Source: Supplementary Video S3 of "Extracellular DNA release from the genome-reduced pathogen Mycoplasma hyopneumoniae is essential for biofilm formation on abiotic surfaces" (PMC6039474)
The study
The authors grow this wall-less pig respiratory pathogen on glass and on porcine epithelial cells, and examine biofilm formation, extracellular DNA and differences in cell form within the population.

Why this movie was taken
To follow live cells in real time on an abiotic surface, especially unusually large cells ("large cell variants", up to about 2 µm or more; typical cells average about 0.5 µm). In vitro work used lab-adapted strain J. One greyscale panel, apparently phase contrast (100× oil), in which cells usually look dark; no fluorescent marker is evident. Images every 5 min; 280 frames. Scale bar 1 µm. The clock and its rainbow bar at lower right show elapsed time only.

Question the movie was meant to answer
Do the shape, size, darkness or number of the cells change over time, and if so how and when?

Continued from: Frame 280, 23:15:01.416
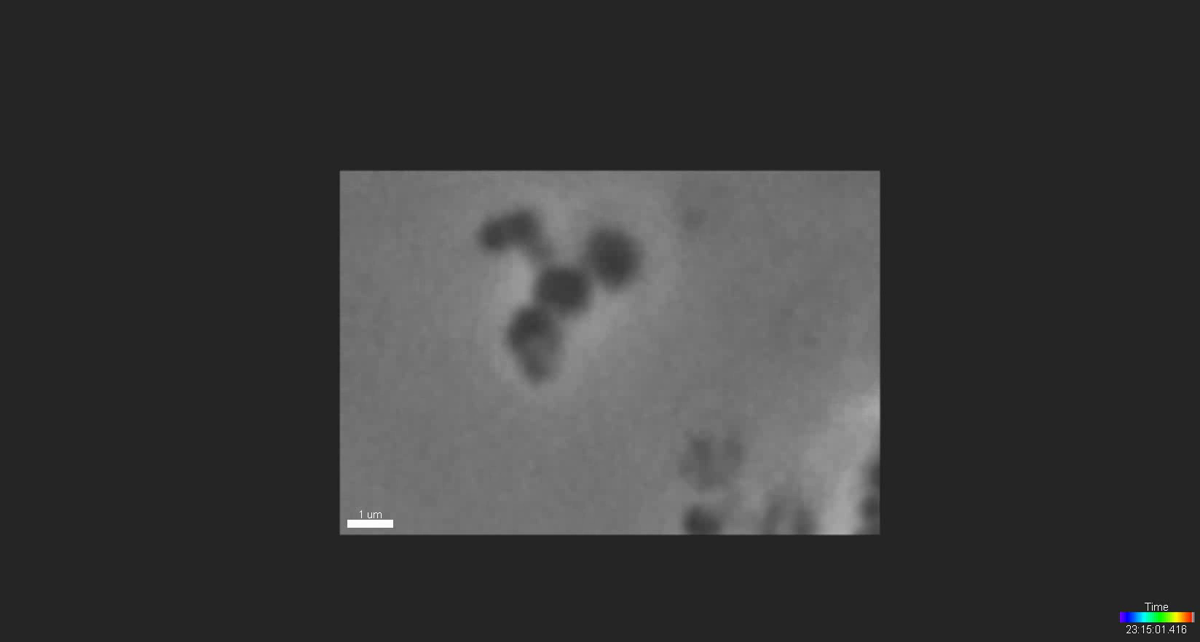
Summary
*M. hyopneumoniae* has no wall, so membrane tension, osmotic balance and attachment set its shape. The movie follows what is almost certainly one large cell variant. It was round and about 2.1 µm wide at 2:10, widened steadily to nearly 2.7 µm by 6:50, and repeatedly deformed and rounded up again. From 7:25 it pinched off a lobe, rounded into two joined bodies at 8:25, and by 10:25 the lobe had become a dense pair of small bodies that stayed tethered beside the cell. The main body reached about 3.0 µm by 13:30. From about 15:00 it became angular, and by 17:05 beaded arms projected from it. It probably tilted out of focus around 18:00, was compact again at 18:45, paled at its centre by 19:35, and was gone with its halo at 19:40. Abrupt rupture is the likeliest reading; unseen detachment cannot be fully excluded. A flexible network of small bodies remained and refolded until 23:15. Nearby surface-attached cells largely held their places without clear division.

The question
Yes, for this cell. Shape changes throughout: compare the joined round bodies at 10:00, the angular form at 16:40, the rounded core at 18:45 and the small bodies at 23:15. Size rises slowly from 2.1 to about 3.0 µm between 2:10 and 13:30; growth fits the steady early part, where a sphere would double in volume in under five hours, but slow swelling is not separated. Darkness holds until 19:10, with brief paling as the cell widens (14:30, 16:00), then the centre pales by 19:35. Number changes when the lobe becomes small companions (8:25 to 10:25) and when the large cell is lost between 19:35 and 19:40. Other small bodies came and went by drift or focus. The supplement's description of Video S3, explosive lysis of a large variant after membrane deformation, matches this sequence; the file supplied as Video S2 shows a pale, ring-like ghost that this cell never forms, so the files do not seem to be swapped. One cell cannot represent the population.

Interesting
First, the cell makes small bodies without obvious binary fission: a pale lobe pinches off and then condenses into a pair, with its total darkness about unchanged. I am fairly sure the pair comes from the lobe, less sure that the pieces are viable or carry a genome. In the study's Video S1 a large cell similarly lobes and carries a chain of beads before becoming a ghost. DNA and membrane dyes, then recovering the small bodies, would test whether this is reproduction or shedding.

Second, the cell vanishes within 5 min after hours of angular deformation, while its tethered companions stay. In Pseudomonas, explosive lysis releases DNA and membrane fragments into biofilms, through an enzyme that attacks the wall [PMC4834629]. A wall-less species would need another trigger, such as osmotic swelling or membrane failure. Imaging every second with a dye for extracellular DNA would show rupture directly and separate it from detachment.

Third, the cell widens from 2.6 to 3.1 µm within 10 minutes (14:20 to 14:30) while paling slightly. This could be water uptake or flattening; I am moderately sure it is not growth. Osmotic shifts with quantitative phase or z-stack imaging would separate them.

